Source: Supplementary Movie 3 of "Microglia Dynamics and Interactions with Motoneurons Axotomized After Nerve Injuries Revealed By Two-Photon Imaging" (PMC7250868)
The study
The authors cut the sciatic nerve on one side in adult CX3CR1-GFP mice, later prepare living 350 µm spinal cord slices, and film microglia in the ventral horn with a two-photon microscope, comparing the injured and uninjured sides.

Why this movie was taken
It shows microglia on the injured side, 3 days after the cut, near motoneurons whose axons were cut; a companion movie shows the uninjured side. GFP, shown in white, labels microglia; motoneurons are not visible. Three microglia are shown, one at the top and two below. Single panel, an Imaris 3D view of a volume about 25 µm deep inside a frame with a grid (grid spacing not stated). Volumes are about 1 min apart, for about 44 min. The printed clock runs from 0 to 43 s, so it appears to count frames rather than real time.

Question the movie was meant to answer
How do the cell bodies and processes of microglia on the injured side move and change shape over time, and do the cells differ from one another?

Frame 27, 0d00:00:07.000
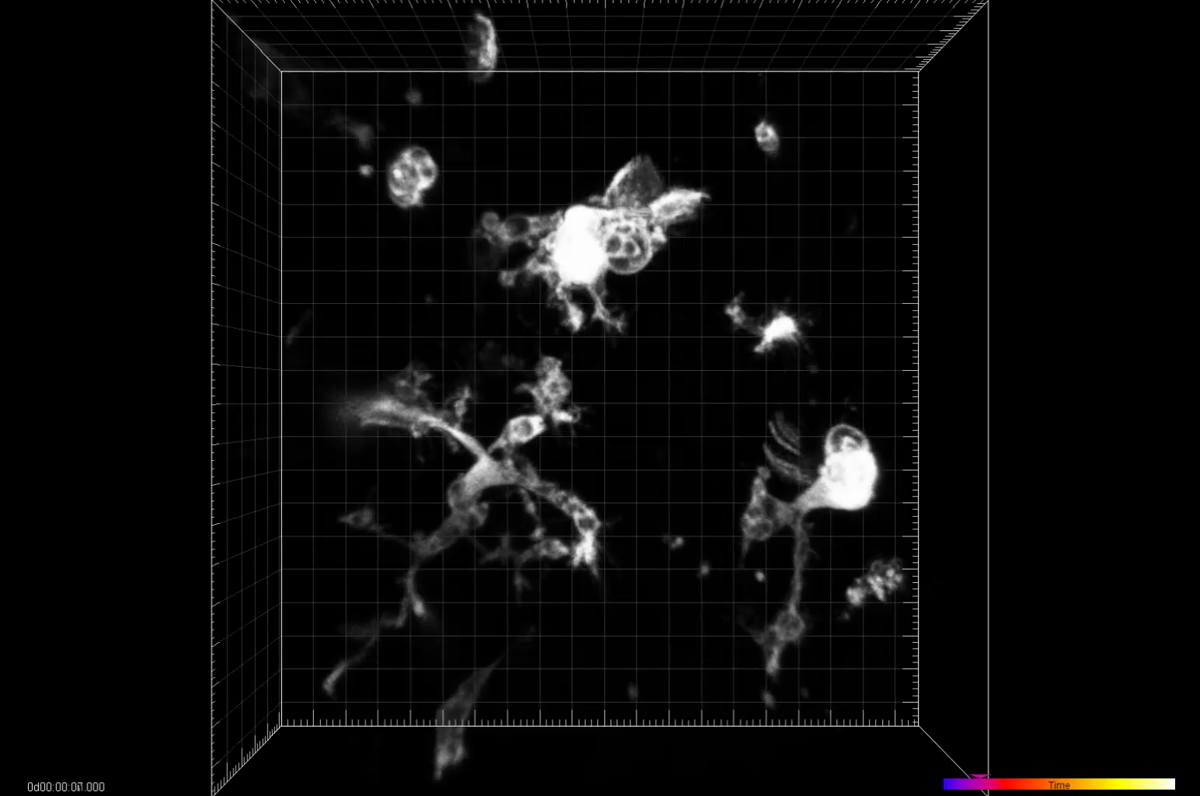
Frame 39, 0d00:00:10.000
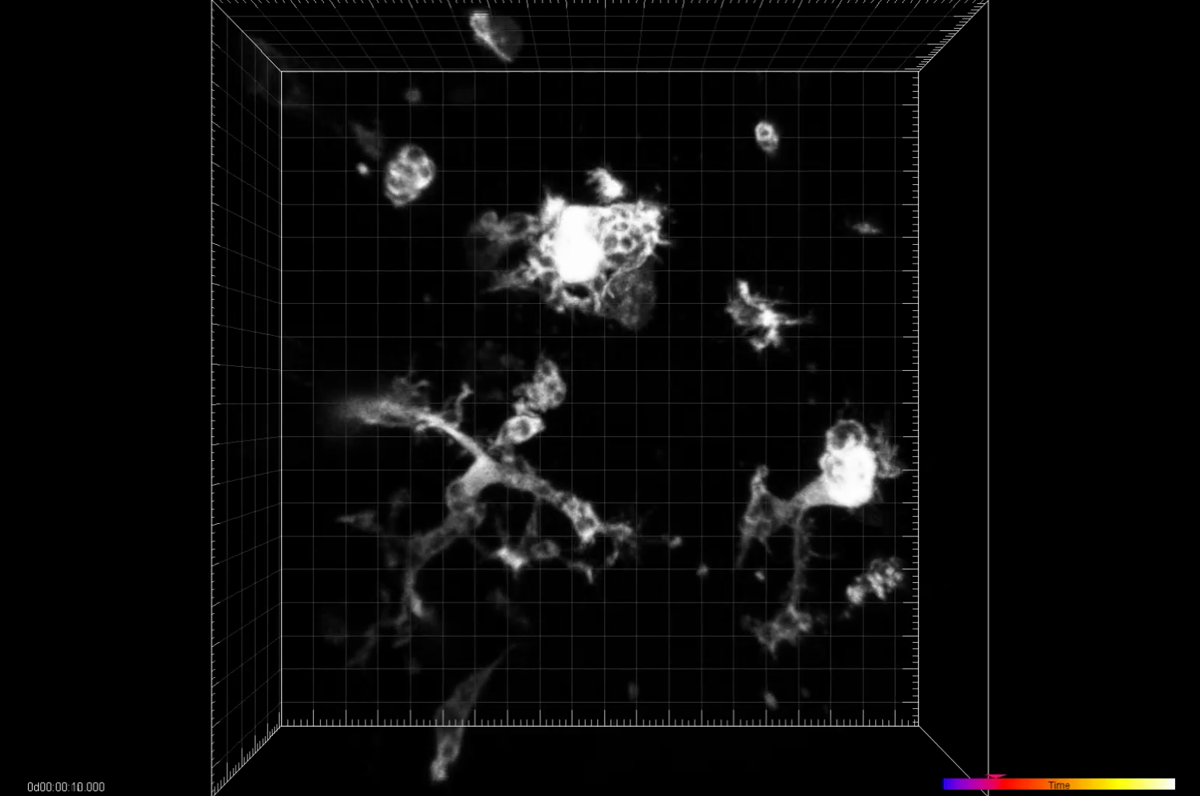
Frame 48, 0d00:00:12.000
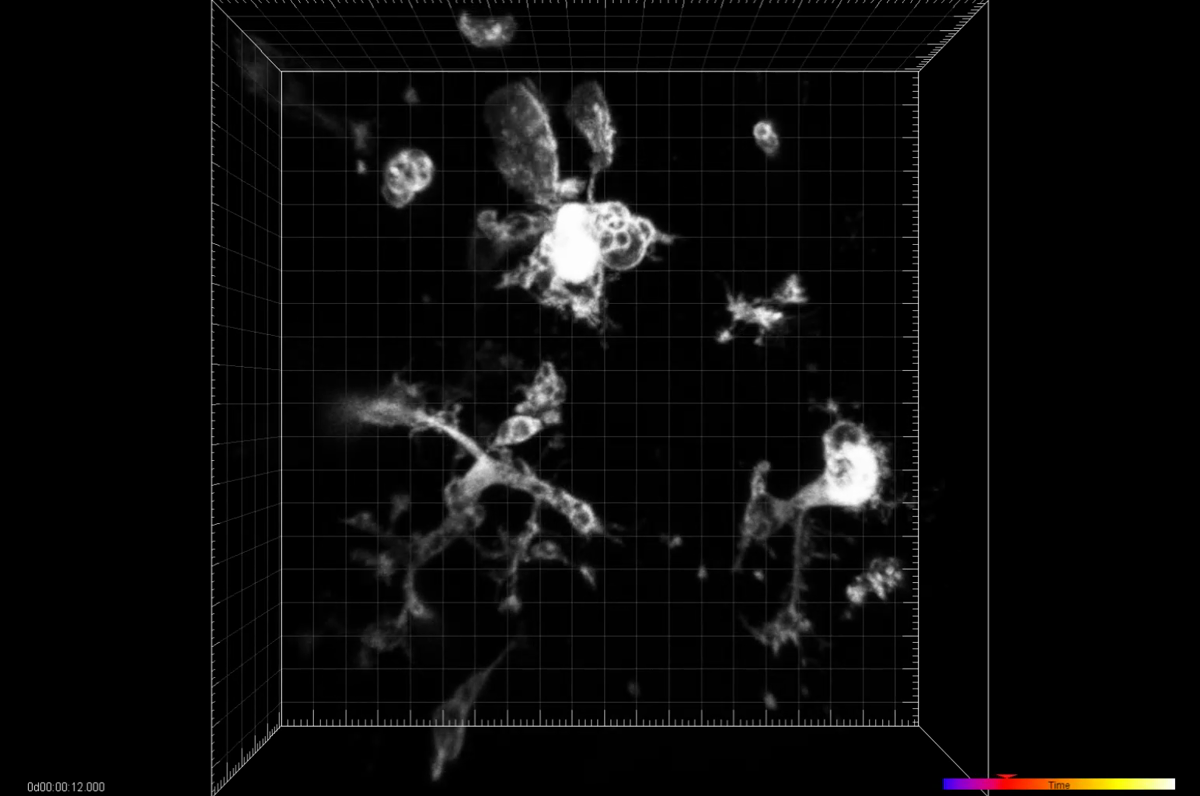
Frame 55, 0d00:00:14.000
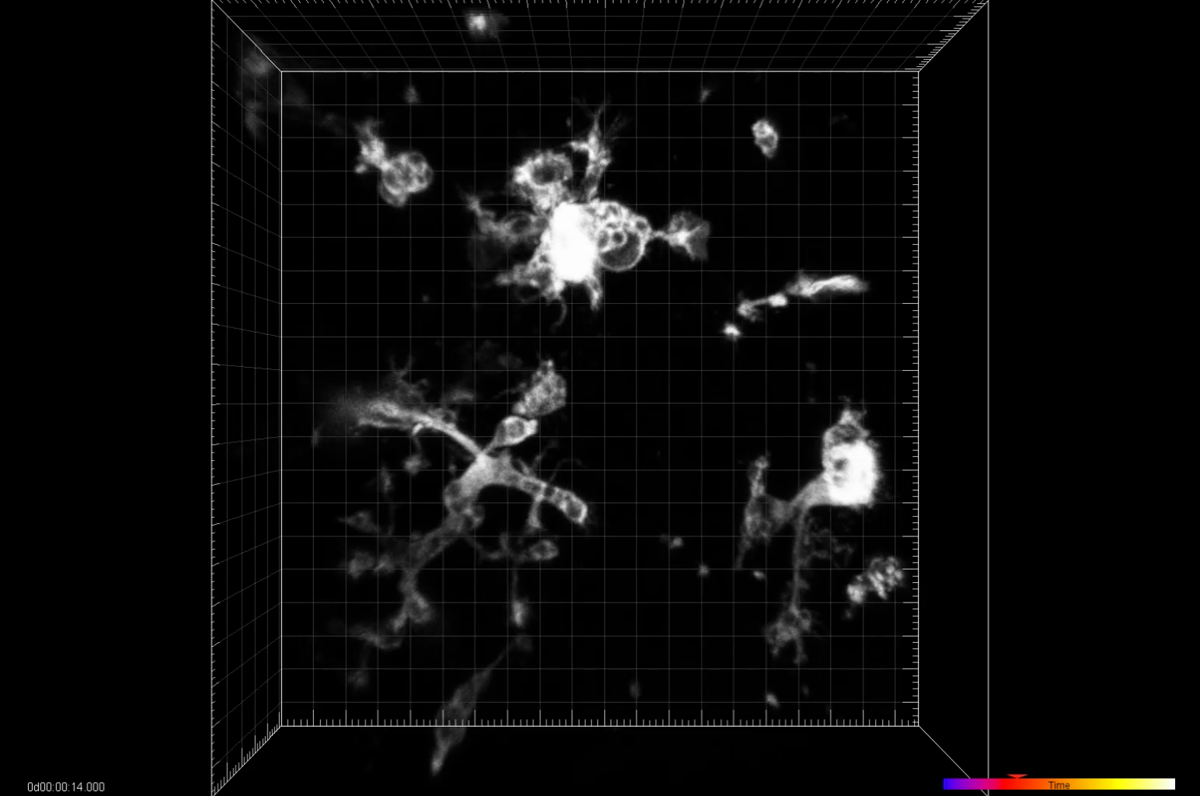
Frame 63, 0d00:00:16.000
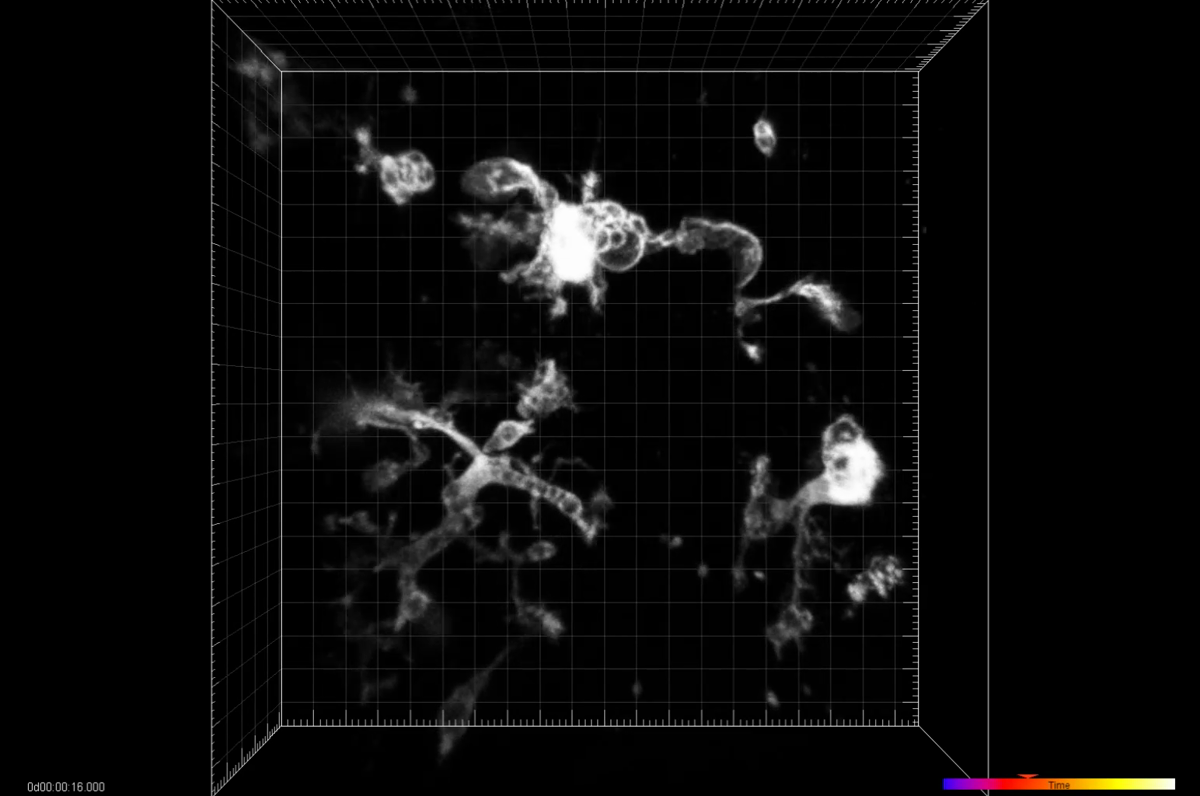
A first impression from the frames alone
One protrusion site beside the vacuole cluster may re-fire about every 8-12 minutes from a knob-like resting stub. Seen: sheets or lobes expand from nearly the same place at about frame 20 (twin thin-walled lobes, followed by a fan and pointed process at 27), frame 63 (long curved sheet), frame 112 (stalked fan) and frame 146 (hollow-looking paddle). Those fall near clock 5-7, 16, 27-28 and 36. Between the later events the cell keeps a small knob or stub there (frames 75-93, 127-135) rather than clearing the site. The notes treat these as separate, independently switching protrusions. Established: actin-wave and Rac/PI3K systems can behave as excitable media with a refractory period. Inference: the site may be a fixed hotspot with a recovery time, perhaps because the adjacent vacuoles supply membrane or signalling lipid. Only four events were seen, so the regularity may be chance.

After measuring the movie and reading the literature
One microglial stalk regrows a sheet repeatedly
In a spinal cord slice, one injured-side microglial cell threw out a thin membrane sheet three times (perhaps four) from nearly the same spot in 44 minutes, but sheets also arose all round that cell, so neither a special hotspot nor a regular rhythm is shown.

The upper microglia in this movie reuses a protrusion site, but tests for a special hotspot and for a clock do not support either.

Tests first. I listed 15 protrusion events on the cell. No more than 4 fall in any 30 degrees, which scattered events would also give (P 0.78 or higher). With so few events this test is weak. Even spacing of the four bursts has P = 0.013 if events may fall anywhere, but 0.04 to 0.17 once bursts need a minimum gap of 4 to 8 minutes, and 0.15 or more if the minute-7 fan is counted separately. The site was also chosen by eye, which these values ignore. Whether the sheets share one origin in depth cannot be tested in a flattened rendering.

What is seen: the file holds 44 volumes, about a minute apart. Membrane outside the large vacuole swells at about minutes 5, 15-18, 28 and 37, at every threshold tried. The last three sheets come from one place in projection. Signal is attached there in all 34 volumes from 10 to 43 at thresholds 50 and 80, drifting about 20 degrees. It is a narrow neck in 19 to 28 of the 34, depending on threshold, and broad or split in others. So a single unbroken stalk is inferred. The first sheet attaches higher and leaves no stub. A knob rests at the site after two of the four events.

Of seven sites measured alike in this movie, only this one has a 10-minute autocorrelation peak. None of five control sites has four bursts, though one has three. A tip in Movie 4 makes cups repeatedly, without a period.

The ordinary reading is a short process making one cup after another, among several active places on the cell. The paper calls such sheets phagocytic cups that retract to the parent process, lasting 8.5 minutes on average. The bursts here last 3 to 6 minutes, so cup length alone does not explain the gaps. Uptake, actin and signalling are untested. The vacuoles as a membrane source gain no support: larger bursts arise above the cell body.

The source paper comes close: Figure 3d circles three of the four events beside one arrowhead, and Figure 3g shows the second. Figure 4 holds no site or interval data. Serial engulfment is known in zebrafish microglia, and pinned excitable waves in Dictyostelium. What is left as new is small: a fourth event, three intervals and a negative clustering test in one cell.

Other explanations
1) Fixed hotspot with a recovery time. For: lag-10 autocorrelation 0.49-0.51, CV 0.10; pinned PIP3 waves exist in Dictyostelium. Against: no angular clustering (P 0.78 or higher); regularity P up to 0.17, uncorrected for selection; 0 of 6 other sites here and 0 of 1 tip in Movie 4 share the period. About 6%.
2) Vacuole cluster supplies membrane or lipid. For: proximity only. Against: larger bursts above the soma (prominence up to 4942 against 2208 px); cups at a distal tip in Movie 4. Untested directly. About 3%.
3) External target near the site attracts repeated attempts. For: at volume 16 the sheet reaches a neighbouring process in projection. Against: sheets point in different directions. Motoneurons are unlabelled, so untested. About 6%.
4) Separate stalks merged by projection. For: likely for the first event and the volume-7 fan; two necks at volume 23. Against: attached signal is continuous from 10 to 43. About 10% for the later three.

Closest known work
Nearest: PMC7250868 (source, opened): same cell, three of four events figured at one arrowhead. Left as new: the volume-28 event, the interval measurement and the negative clustering test.
PMC9674339 (passages opened): zebrafish microglia engulf sequentially, one branch at a time, with aborted attempts; delay between engulfments grows with distance. Same: serial cups at branch tips. Differs: development; engulfment and centrosome tracked; no fixed-site interval in the passages read.
PMC8479871 (passages opened): periodic PIP3 waves pinned at the contact perimeter of Dictyostelium. Differs: actin blocked, no microglia, no cups measured.
PMC4713067 (passages opened): neuronal lamellipodia cycle every 86.5 s. Differs: neurons, much faster.
PMC7614961, PMC7616836 (not opened; listed): macropinocytic cups in Dictyostelium.

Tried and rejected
Held frames: worked on 44 volumes. Threshold choice: four peaks at 40-95. Drift and dimming: tracked vacuole, slow dimming only. Alternation with sheets above the soma: none. Angular hotspot: not above chance. Same period at other sites or in Movie 4: none. My earlier wording of a narrow neck in every volume was too strong: narrow in 19-28 of 34, depending on threshold. Not used: reach values clipped at 110 px; the volume-30 circle fit. The Movie 2 against Movie 1-cell comparison of frame change (1.9% against 4.7%) used unequal crops and is not evidence on site reuse.

